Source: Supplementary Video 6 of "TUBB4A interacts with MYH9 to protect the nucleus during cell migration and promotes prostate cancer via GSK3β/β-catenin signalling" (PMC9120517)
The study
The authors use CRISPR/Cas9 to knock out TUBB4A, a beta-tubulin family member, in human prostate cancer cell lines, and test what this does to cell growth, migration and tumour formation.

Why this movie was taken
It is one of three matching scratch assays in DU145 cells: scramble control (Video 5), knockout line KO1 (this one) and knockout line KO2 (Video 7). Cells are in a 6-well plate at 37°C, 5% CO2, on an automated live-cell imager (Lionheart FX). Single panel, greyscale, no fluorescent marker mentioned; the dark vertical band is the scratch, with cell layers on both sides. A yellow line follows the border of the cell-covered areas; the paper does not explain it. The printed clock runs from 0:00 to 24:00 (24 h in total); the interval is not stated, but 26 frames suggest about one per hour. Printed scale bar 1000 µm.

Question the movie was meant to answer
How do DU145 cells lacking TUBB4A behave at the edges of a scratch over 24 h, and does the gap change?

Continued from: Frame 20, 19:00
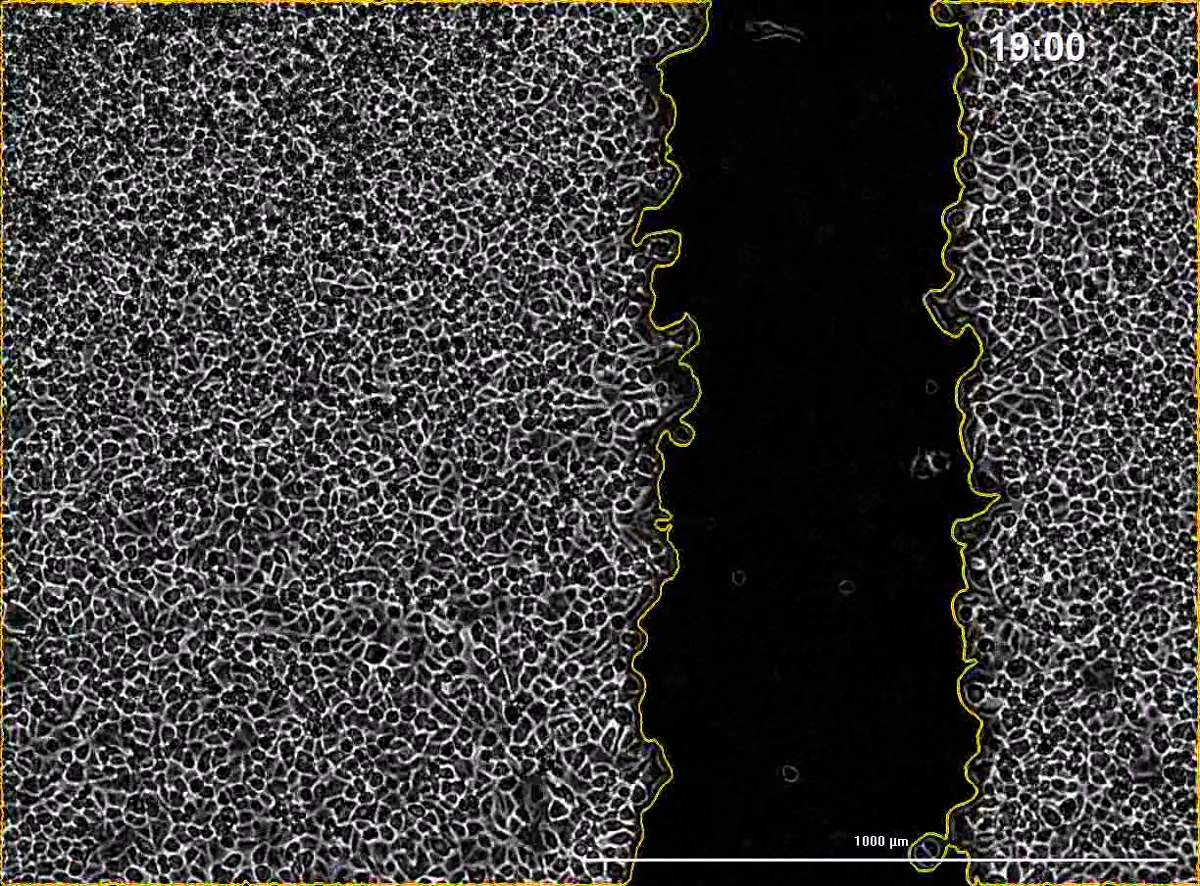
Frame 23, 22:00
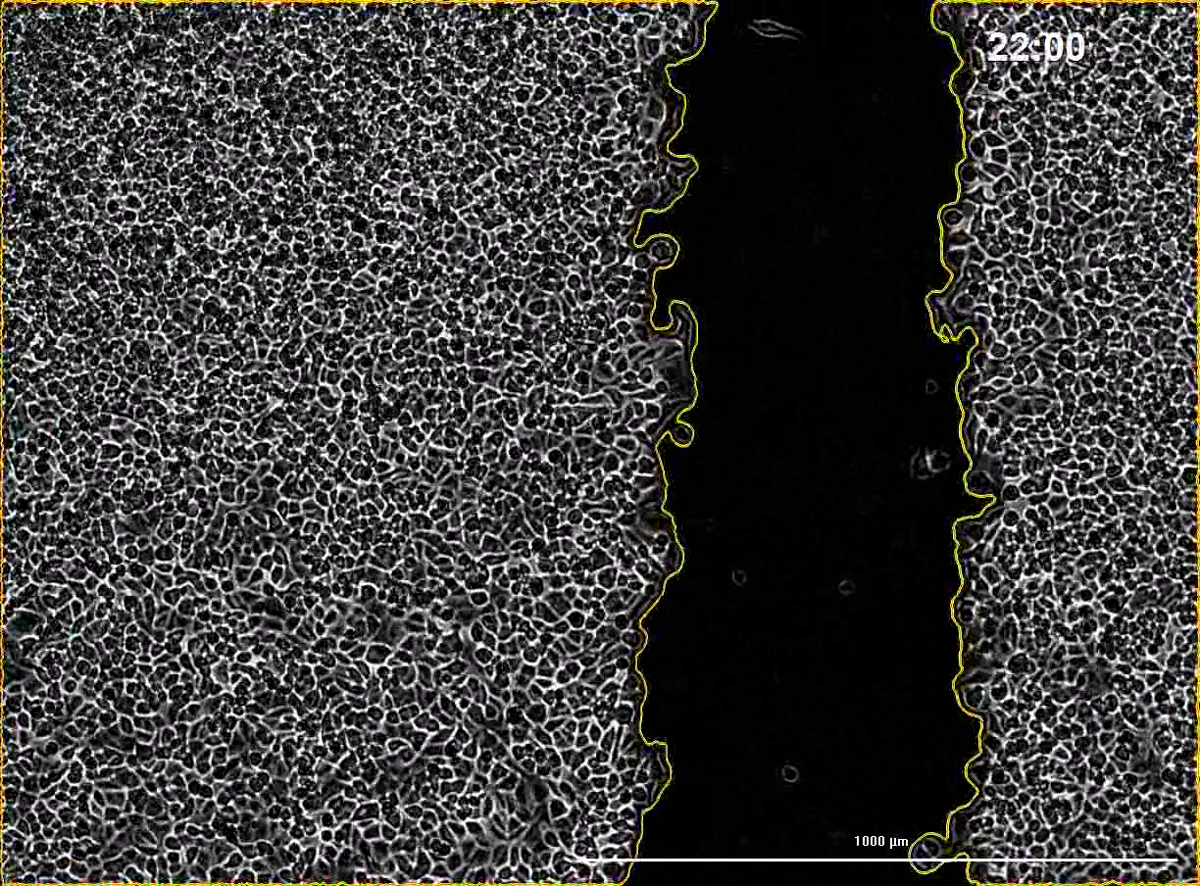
The knockout fronts remain slow, but one stalled leader regains ground. On the larger sheet, the wedge that drew back by 16:00 sharpens again and gains roughly 25-30 µm, more than half of it by 20:00. Its lead cells have probably rebuilt adhesions, so that retraction was reversible, not a lasting failure of polarity. The broad lobe below it gains nothing forward; by 22:00 its front has smoothed and its shoulder has spread sideways toward the finger, whose rounded head remains stalled. The last indentation where the dark pocket was disappears by 21:00, completing that follower infill.

The smaller sheet adds only a few micrometres and its notch persists, leaving an average gap of roughly 485-495 µm. Both fronts together have therefore covered only about 90 µm in 22 h, whereas the control sheets cover about 340 µm in the same time. That contrast fits weaker migration without TUBB4A, but the knockout sheets began more crowded, so density may contribute. The touching pair stays irregular without separating or clearly flattening further, so division remains unproven.

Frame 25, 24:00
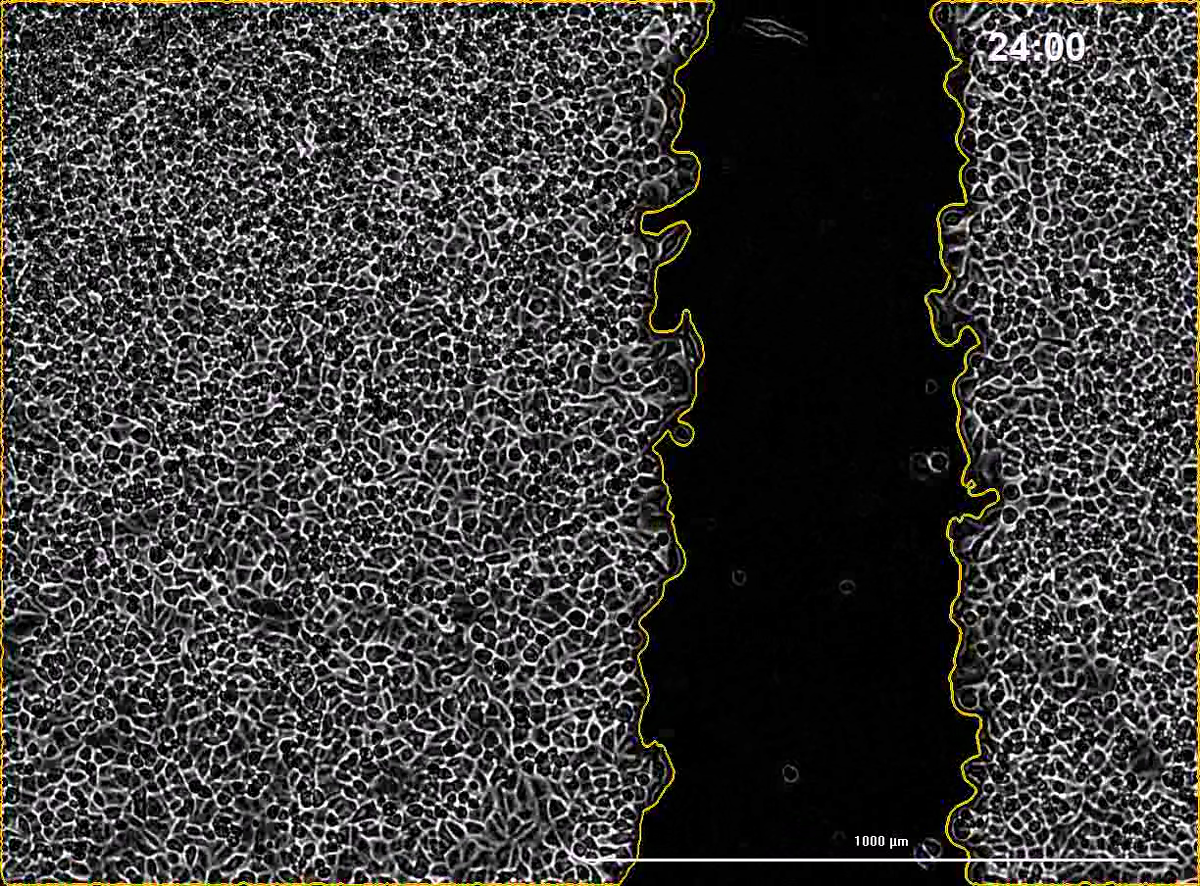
The finger's long-stalled lead cell seems to regain polarity, so that stall was reversible. Its rounded head becomes angular by 23:00 and a pointed, elongated tip by 24:00, about 20 µm further into the gap but only about 10 µm beyond where it had first stalled. No daughters appear, so renewed adhesion and protrusion fit better than division, though the lead cell may have changed. The broad lobe gains about 10 µm and extends a thin process from its upper shoulder, while followers partly fill the hollow between the wedge and the lobe at the edge of the field.

The smaller front barely moves and its notch persists; its apparent retreat near the lower edge is only the outline releasing a body it had enclosed. One member of the touching pair is rounder again, weakening the idea of daughters steadily re-spreading.

After 24 h the gap averages roughly 480–490 µm, about one-sixth narrower. The control gap narrows by about half, and the second knockout line's by about one-fifth. These knockout cells can protrude and repolarise, but seldom sustain advance, and two independent lines behaving alike makes a clone effect less likely. The denser knockout sheets and the lack of a rescue in these movies still keep TUBB4A loss from being the only explanation.

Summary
A scratch frees the border cells of an epithelial-like DU145 sheet. In epithelia generally, such cells polarise, extend actin-driven lamellae, grip the substrate and pull followers through junctions, while microtubules stabilise direction and renew adhesions. These cells lack TUBB4A, but other beta-tubulin isotypes probably maintain an array.

At 0:00 the sheets were compact and blunt-edged, about 580 µm apart, and closure was not measurable by 1:00. By 4:00 a few groups of border cells had sent out lobes while most of the front had barely moved. From 7:00 to 13:00 outgrowth stayed local, forming a finger, a wedge and a flat patch, with cells behind the most active stretch elongating toward the gap. At the edge of the field a broader lobe advanced about 80 µm by 13:00 and then filled with rows of cells, the largest advance in the movie. From 16:00 leaders mostly stalled while followers filled the spaces between them, merging two outgrowths by about 18:00. The wedge drew back by 16:00 and recovered from 20:00; the finger's tip elongated again by 24:00. The final gap averaged about 480–490 µm.

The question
This movie shows how the knockout cells behave, and the matching movies show that it is slower than the control. The 0:00 and 24:00 frames show clearly that the gap narrows by about one-sixth (about 100 µm), with each sheet contributing about 50 µm after allowing for early stage drift. The gap stays fully open. The 4:00, 13:00 and 19:00 frames show how: TUBB4A-knockout cells protrude, form leaders and stay cohesive, but outgrowth is patchy and rarely sustained. In the scramble control (Video 5) the gap narrows by about half (roughly 710 to 345 µm), starting within the first hour and along most of both margins. In the second knockout line (Video 7) it narrows by about one-fifth, so a peculiarity of one clone is an unlikely explanation. Knocking down TUBB4A also slowed scratch closure in melanoma cells (PMC10345940). One limit is that the knockout sheets started about 20–30% more crowded than the control; each movie also shows only one field. The movies cannot separate migration from proliferation, or reveal the microtubule mechanism.

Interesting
Within the larger sheet, the front advances most where the cells behind are densest (about 70 µm) and least beside its looser region (about 20 µm), where cells gradually fill the loose patches instead. Crowding may push the front, or local scratch damage may differ. Yet the less crowded control moves fastest, so crowding alone does not set the speed. I am fairly sure of the pattern, not the cause. Scratches at matched and graded densities with proliferation blocked, plus traction-force microscopy, would test it.

Leaders stall reversibly, and an isolated cell went from round to spindle-shaped without travelling. In the control, cells behind the smaller sheet's margin stream toward the gap at about 1.5 µm per hour, while the same region here shows no net flow. Knockout cells may polarise yet fail to maintain productive adhesion or draw the sheet along. I am fairly sure of the shape changes and the missing flow; a link to microtubules is a guess. Imaging microtubules, paxillin and centrosomes in control, knockout and TUBB4A-rescued cells would test it.

The smaller sheet's notch persists from 0:00 to 24:00, its tip moving only about 15 µm after 4:00 while neighbouring margins gained about 20–40 µm. Damaged substrate or poorly motile border cells could explain this. I am confident it persists, not why. Matrix staining, viability dye and barrier-made gaps that avoid scraping could distinguish these.

